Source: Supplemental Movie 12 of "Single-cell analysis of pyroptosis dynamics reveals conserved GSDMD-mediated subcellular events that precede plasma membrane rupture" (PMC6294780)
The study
The authors trigger pyroptosis, a lytic form of regulated cell death, in primary mouse bone marrow-derived macrophages (B6Nlrp1b+) through different inflammasomes, and follow single cells by live spinning disk confocal microscopy.

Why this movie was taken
To follow the nucleus after FlaTox (anthrax protective antigen plus LFn-FlaA, which delivers flagellin into the cytosol and activates the NAIP5/NLRC4 inflammasome). Left: DIC. Right: fluorescence, maximum intensity projection of 5 or 8 planes 2 µm apart. Blue is Hoechst (DNA). Green is Sytox Green in the medium, which stains DNA once the plasma membrane is permeable. The upper row is probably a mock-treated cell and the lower row a FlaTox-treated cell, as in the companion movies (this movie's own legend was not available). Zero is the start of imaging. Each row has its own clock, probably h:min: upper 00:00 to 02:30, lower 00:00 to 00:45, so the rows are not time-matched. The figure legend says 10 min per frame; this fits only the upper clock. Scale bar 10 µm.

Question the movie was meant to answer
Do the shape and size of the nucleus change after FlaTox, and if so, when relative to Sytox Green entry?

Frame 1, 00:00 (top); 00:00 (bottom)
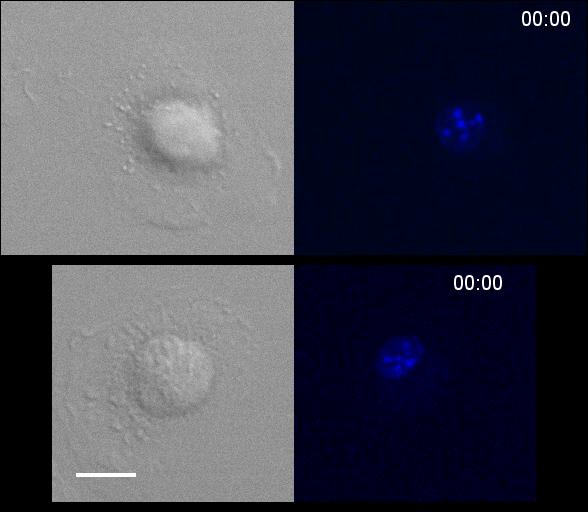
Two bone marrow-derived macrophages are still intact, each with a thick cell body holding the nucleus and a thin, spread margin attached to the substrate. The upper cell is probably mock-treated and the lower one FlaTox-treated. From other work, protective antigen carries LFn-FlaA into the cytosol, where NAIP5 binds the flagellin and nucleates NLRC4. This assembly activates caspase-1, which cleaves gasdermin D, and the freed N-terminal fragments form pores in the plasma membrane. Ions and water then move across it, and the cell can swell and lyse. The experiment asks whether the nucleus changes before or after the membrane becomes permeable to Sytox Green.

Both plasma membranes currently exclude Sytox, since neither nucleus shows its signal; pores too few to admit detectable dye cannot be ruled out. Hoechst, which crosses intact membranes, shows one compact nucleus per cell, roughly 7 to 8 µm across. Its bright spots are probably chromocentres, the clustered AT-rich pericentromeric heterochromatin typical of mouse cells, so chromatin still has its interphase organisation. The lower cell has a rounded, textured body with small vesicles or ruffles over its margin, but the upper cell also has peripheral granules, so this is not evidence of pyroptosis. Inflammasome signalling may already have begun in the lower cell, but neither dye reports it.

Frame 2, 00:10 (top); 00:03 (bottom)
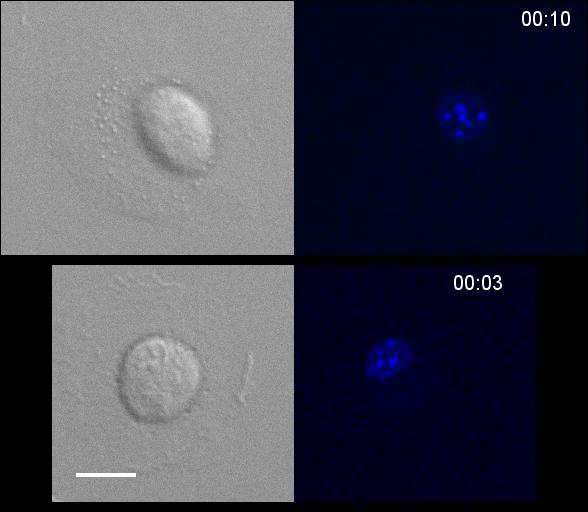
The FlaTox-treated macrophage has changed its surface, but its nucleus has not yet followed. Within 3 minutes its cell body has become a more sharply outlined, almost circular dome, and most of the small vesicles or ruffles on its margin are no longer visible. The body is still about 13 to 14 µm wide, so this is not clear swelling. Early gasdermin D pores could disturb ion balance and the cortical cytoskeleton in this way, but ordinary ruffle turnover or a different DIC focal plane could also explain it.

The nucleus remains about 7 to 8 µm across with distinct chromocentres. It moves about 2 µm together with the cell body, and the chromocentres' new arrangement probably reflects nuclear rotation. Sytox is still excluded, so neither nuclear shrinkage nor dye entry has begun.

Over its 10 minutes, the probable mock cell changes from a polygonal to a smooth oval body while its nucleus keeps its size, which shows that macrophages can reshape without dying.

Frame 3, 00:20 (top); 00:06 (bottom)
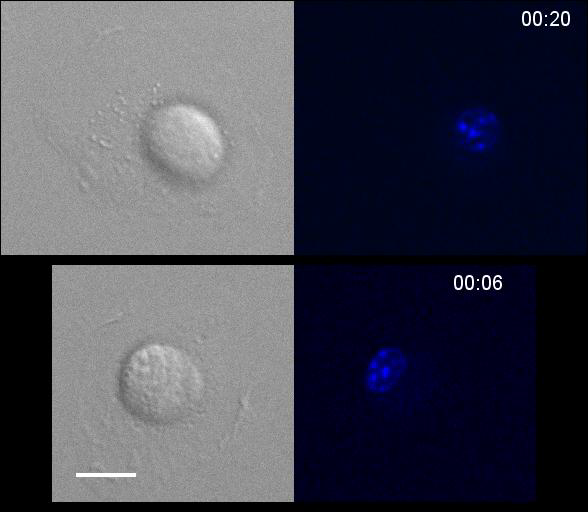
The FlaTox-treated macrophage is still before permeabilisation at 6 minutes: its nucleus excludes Sytox and keeps discrete chromocentres. The cell body stays about 13 to 14 µm wide, so there is no sign of net water uptake. Its outline has softened on the side away from the nucleus, and small ruffles or vesicles show again on the margin. This partial reversal weakens the earlier suggestion that early gasdermin D pores had sharpened the outline, and favours ordinary ruffle turnover or a focus difference.

The nucleus is now a slightly slimmer oval, about 8 by 6 µm, with its chromocentres rearranged. Rotation or tilting of a flattened nucleus, seen in projection, would probably explain this without any volume loss.

The probable mock cell supports that caution. Its body rounds further and shifts 2 to 3 µm along with its nucleus, whose projected width also narrows slightly, from about 8 to 7 µm, while Sytox stays out. Small changes in nuclear outline therefore fall within the variation of a living, moving macrophage.

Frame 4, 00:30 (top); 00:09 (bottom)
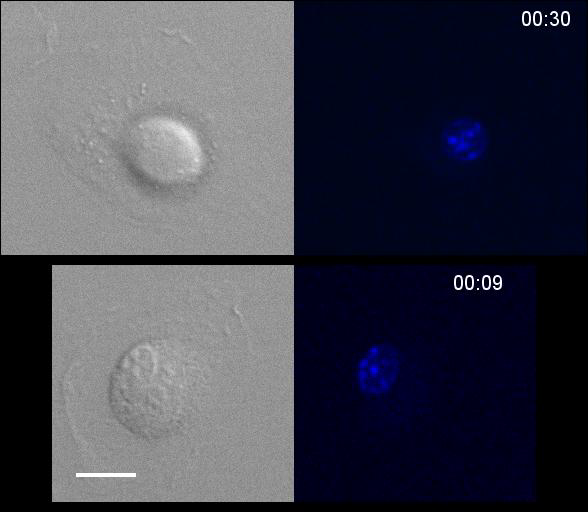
The FlaTox-treated macrophage's cell body has now changed more than at any earlier step. It has flattened or swollen sideways, from about 13 to 16 µm along its longer axis. Its steep edge has dissolved into the margin on the side away from the nucleus, and the body has lost DIC relief, so internal granules and the nucleus itself show through: a curved rim with grainy relief inside follows the edge of the Hoechst outline. Early gasdermin D pores passing ions and water, but too little Sytox to detect, could dilute the cytoplasm and loosen the cortex in this way. Active spreading, with thin ruffles at the periphery, or a focus shift would look similar, and area alone does not give volume.

The nucleus has not shrunk: it measures about 7 by 8.5 µm, slightly longer than before, with discrete chromocentres and no Sytox. A cell-body change therefore probably precedes any nuclear one.

The probable mock cell moves 2 to 3 µm with its nucleus but keeps a smooth, high dome and excludes Sytox.

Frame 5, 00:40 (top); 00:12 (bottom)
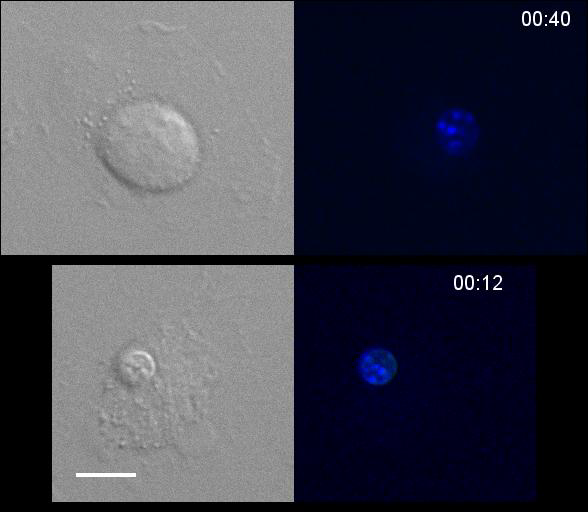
The FlaTox-treated macrophage has become permeable and lost its domed shape between 9 and 12 minutes. Sytox now weakly stains the whole nucleus, about 1.6 times more strongly on one side, so the dye has only begun to bind DNA. Gasdermin D pores, perhaps followed by membrane rupture, probably let it in. The body has become a flat, granular sheet about 20 µm across, suggesting lost cortical support and soluble contents, though swelling that thins and dilutes the cell could look the same. A faint, smooth bulge about 6 µm wide at its edge may be a membrane balloon, as pyroptotic cells form in other work (PMC12012027).

The nucleus has changed in the same interval, from a 7 by 8.5 µm oval to a circle about 6.4 µm wide that stands out in DIC. Its projected area falls by roughly 20 to 30%, but a flattened nucleus released from cytoskeletal tension could round up without losing volume. Chromocentres persist. Three-minute sampling cannot order nuclear rounding and Sytox entry.

The probable mock cell also broadens, to about 17 µm, and loses relief, yet its nucleus stays 7 to 8 µm and excludes Sytox. This weakens the earlier reading of flattening at 9 minutes as a pore effect.

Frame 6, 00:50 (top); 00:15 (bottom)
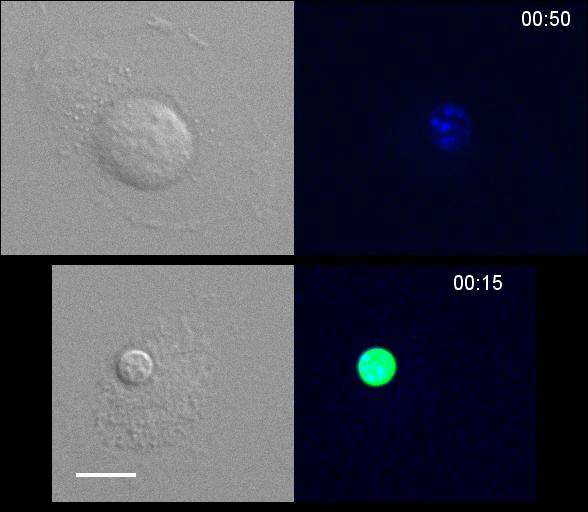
The FlaTox-treated macrophage's nucleus fills with Sytox between 12 and 15 minutes, going from a faint, uneven stain to a bright signal over its whole area. The plasma membrane is therefore now freely permeable, and the dye has reached DNA throughout the nucleus.

The nucleus shrinks a little more as this happens. It was already nearly circular, but its Hoechst diameter falls from about 6.4 to 6.0 µm, roughly 15% of its area, and it is about 6% narrower in DIC; the Sytox disc looks wider only because its display is saturated. Most of the rounding thus came before heavy Sytox loading, which cannot have caused it, but shrinkage continued after dye entry began. Chromatin compaction, loss of soluble nuclear contents or further rise in nuclear height could each explain this. Patchy Hoechst still suggests chromocentres, and virtually no Sytox appears outside the nucleus, so chromatin has not visibly spilled out. The faint bulge at the remnant's edge is gone, and the flat sheet loses relief, probably as remaining contents leak or settle.

The probable mock cell sends out a broad, granular margin with distant ruffles and still excludes Sytox, as expected of a living macrophage.

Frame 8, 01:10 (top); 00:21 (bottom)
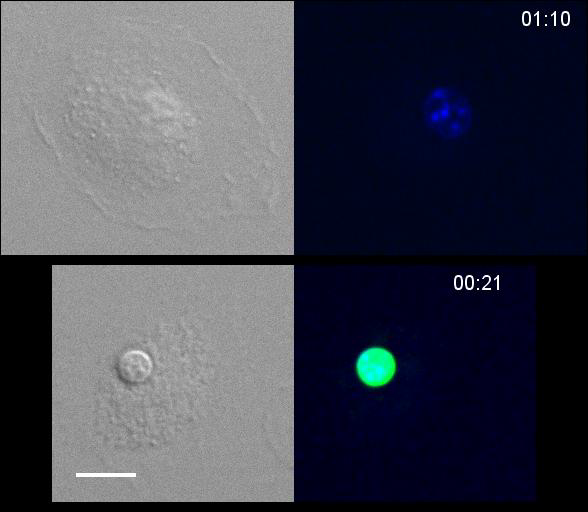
The FlaTox-treated macrophage's nucleus has reached a stable size, neither shrinking, swelling nor breaking up between 15 and 21 minutes. It stays a circle about 6 µm wide in Hoechst, and the flat remnant keeps its 20 µm extent. Dye binding has probably not yet reached a plateau: Sytox is saturated in the nucleus, but the faint optical halo that this bright object casts around itself keeps strengthening. The nuclear change was therefore confined to a few minutes around permeabilisation, not a slow condensation.

The probable mock cell flattens over its 20 minutes: its dome disappears into a granular sheet, ringed by ruffles at the distant margin, while Sytox stays out. Its nucleus rotates by about 45°, the chromocentres turning together; in other cells, microtubule motors pulling on the envelope drive such rotation. It also broadens, from about 7 by 8 to 8 by 8.7 µm, probably because the spreading cell presses it flatter. That supports the reverse explanation for the dying cell: if its nucleus was only about 3.6 µm tall before lysis, rounding into a sphere would account for the lost area without volume loss. Height is not visible here.

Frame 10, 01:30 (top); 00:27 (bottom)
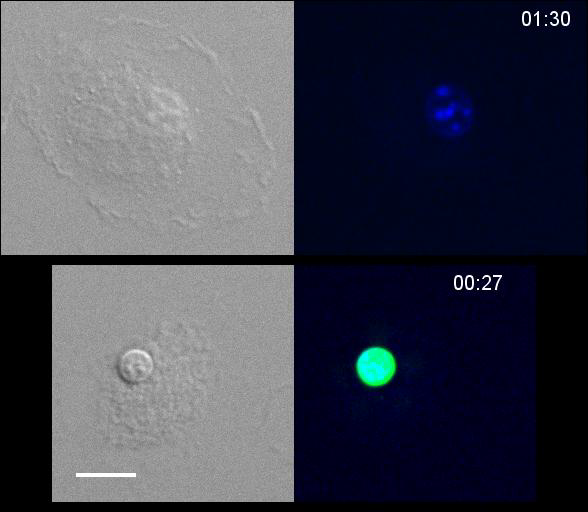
The FlaTox-treated macrophage's nucleus stays unchanged in size from 21 to 27 minutes, still a smooth, Sytox-filled circle about 6 µm wide. It has now kept this size for 12 minutes since the dye filled it, which further argues against slow condensation or osmotic swelling. Chromatin remains confined, probably by an intact lamina. Sytox alone cannot test the envelope, because a dye this small could enter through nuclear pores. The faint Sytox haze around the nucleus strengthens a little, but it consists of separate lobes at fixed positions around it, as expected of optical crosstalk from a very bright object. It therefore suggests that the nucleus is still gaining dye rather than that DNA is spilling out. The remnant stays adherent, and its granules look slightly coarser, perhaps from organelles swelling or vesiculating, though focus could do this too.

The probable mock cell remains active over its 20 minutes. Ruffles come and go around its margin, which takes actin turnover and ATP, and its chromocentres turn slightly within a nucleus still about 8 by 8.7 µm and free of Sytox.

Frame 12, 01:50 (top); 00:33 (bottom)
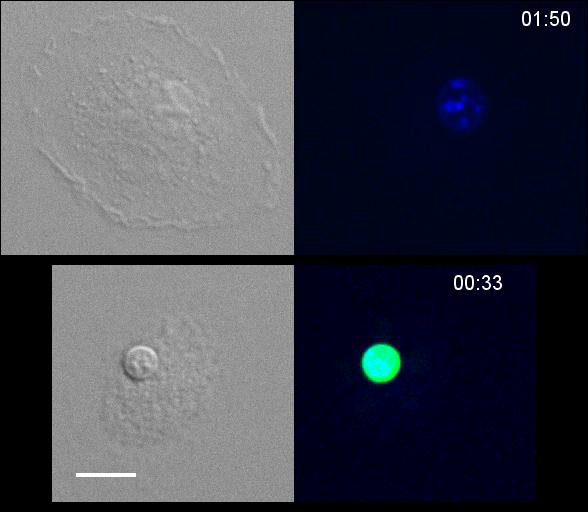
The FlaTox-treated macrophage stays in its end state from 27 to 33 minutes. Its nucleus remains a smooth, Sytox-filled circle about 6 µm wide, its size now unchanged for 18 minutes. Nucleus and remnant shift together by about 1 µm, so the nucleus probably remains tethered to the cytoskeletal and organelle residue, although stage drift would look the same. The remnant's granules look finer and flatter again, so their earlier apparent coarsening was probably a focus difference rather than organelle swelling.

The probable mock cell continues to remodel its edge. Ruffles that were scattered join into a nearly continuous rim along two sides by 01:40, then break up along part of the margin by 01:50 while persisting elsewhere. This local turnover probably reflects cycles of actin assembly and disassembly in a living cell. Its nucleus swings by about 35 to 40° by 01:40 and turns most of the way back by 01:50, so forces on it still act and reverse within minutes. It also moves about 2 µm with the cell body but keeps its size and still excludes Sytox, so movement alone does not produce the dying cell's nuclear rounding.

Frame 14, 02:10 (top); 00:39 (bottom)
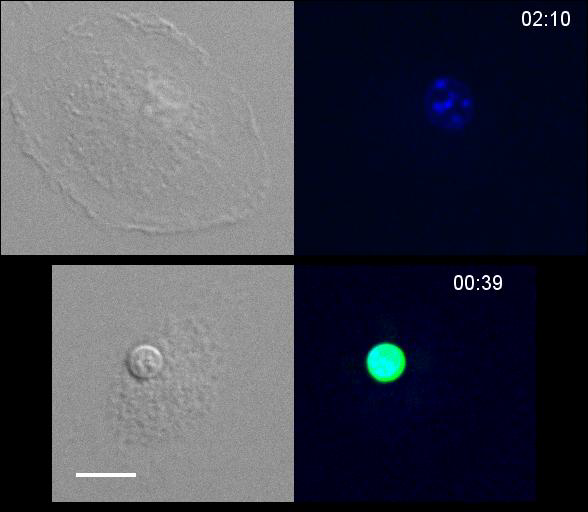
The FlaTox-treated macrophage's nucleus stays in its end state from 33 to 39 minutes, a smooth, Sytox-filled circle about 6 µm wide, its size now stable for 24 minutes. Grainy relief inside it persists in DIC, probably nucleoli or chromatin clumps, so its contents have not visibly dissolved or escaped. Nucleus and remnant again shift together by about 1 µm, between 36 and 39 minutes. Because the remnant keeps its outline, this is passive displacement or stage drift rather than contraction.

The probable mock cell moves unevenly over its 20 minutes. The margin farthest from the nucleus extends about 3 to 4 µm and the opposite edge retracts 1 to 2 µm. The nucleus and cell body move about 2 µm the same way, which only reverses their shift between 01:40 and 01:50 and could be partly drift. The extra extension at one edge cannot be, and probably reflects actin-driven protrusion. Ruffles form a nearly closed rim by 02:00, then open into gaps by 02:10. The nucleus remains about 8 by 8.7 µm with its chromocentre pattern, and excludes Sytox.

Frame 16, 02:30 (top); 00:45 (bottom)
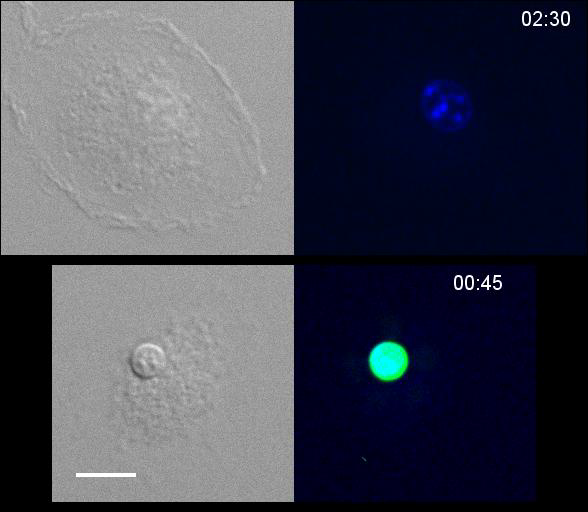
The movie ends with the FlaTox-treated macrophage's nucleus still in its end state: from 39 to 45 minutes it remains a Sytox-filled circle about 6 µm wide, with grainy internal relief in DIC. In this cell, the nucleus therefore changes only between 9 and 15 minutes: it rounds and loses 20 to 30% of its projected area by the first faint Sytox at 12 minutes, then loses about 15% more as the dye floods in. The order of rounding and first dye entry is unresolved. For the remaining 30 minutes the nucleus does not visibly shrink further or fragment. Volume loss remains unproven because height is not visible.

The probable mock cell rotates its nucleus again, by about 20 to 25° between 02:10 and 02:20: the chromocentres turn together, with little movement of the nuclear centre. Its nucleus excludes Sytox and stays near 8 by 8.7 µm. Ruffles reseal one flank and appear at another edge, but the earlier extension of the far margin does not continue.

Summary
In FlaTox-treated macrophages, delivered flagellin is known to activate NAIP5/NLRC4 and caspase-1, which cleaves gasdermin D; its fragments form plasma-membrane pores that lead to lysis. None of these proteins is labelled here. The probable FlaTox cell excluded Sytox through 00:09, while its body flattened or spread and its nucleus remained an oval with distinct chromocentres. By 00:12, the body had become a thin, granular sheet, the nucleus had rounded, and Sytox had begun to bind DNA. By 00:15, Sytox filled the nucleus, which had shrunk a little more, to about 6 µm wide in Hoechst; it then kept its size and smooth outline to 00:45.

The probable mock cell excluded Sytox through 02:30. It changed from a dome to a broad sheet with shifting ruffles, and its nucleus widened to about 8 by 8.7 µm, moved with the cell and rotated repeatedly, by up to about 45° in 20 minutes. Reshaping and flattening are therefore compatible with survival, whereas abrupt nuclear rounding with Sytox entry marked the dying cell.

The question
The movie answers this partly. The probable FlaTox nucleus clearly changes shape and projected size: a 7 by 8.5 µm oval at 00:09 becomes a circle about 6.4 µm wide at 00:12, losing 20 to 30% of its area, and loses about 15% more by 00:15. Size then holds to 00:45. Faint Sytox first appears at 00:12, so most of the change precedes heavy dye loading and a smaller part accompanies it, but the order of rounding and first entry is unresolved. True volume loss is unproven because height is not visible. The probable mock nucleus neither rounded abruptly nor took up Sytox.

The paper's other movies point the same way. In the FlaTox cell of Supplemental Movie 8, the nucleus stands out in DIC and the mitochondrial TMRM signal is lost one 3-minute frame before Sytox is detected; the stained nucleus then shrinks by about 30% over an hour. In the LeTx cell of Supplemental Movie 11, nuclear area has fallen by about 29% when Sytox is only a trace, then by about 19% more in the next frame. Nuclear rounding and condensation are also described in pyroptosis generally (PMC12012027). This movie has one cell per condition, the treatments are inferred, and the intervals depend on the lower clock, which conflicts with the legend.

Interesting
1. The nucleus may round because the dying cell stops flattening it. The mock nucleus widens as its cell spreads, which fits the same mechanics. The further shrinkage of an already circular nucleus suggests that compaction or loss of contents may add to it. Confidence is moderate for mechanical release and low for whether volume changes. Fast, finely spaced z-stacks with a labelled nuclear envelope would measure volume; depolymerising actin in living cells would test whether release alone rounds the nucleus.

2. Chromatin stays confined for at least 33 minutes after permeabilisation, with grainy relief in DIC, suggesting that the lamina or chromatin itself resists dispersal. The faint Sytox lobes around the nucleus look like optical crosstalk, not escaped DNA. Confidence is high for confinement and low for the cause. Lamin imaging, lamin-deficient macrophages and fluorescent dextrans excluded by nuclear pores would separate lamina support from envelope integrity.

3. The FlaTox cell still has thin peripheral ruffles at 00:09, but none are visible at 00:15. Actin-driven edge activity may persist until near lysis and then stop as ATP and soluble proteins leak out. Confidence is moderate for the loss and low for the cause, since ruffles could simply retract. Labelled F-actin, an ATP sensor and Sytox, imaged every few seconds, would order these events.

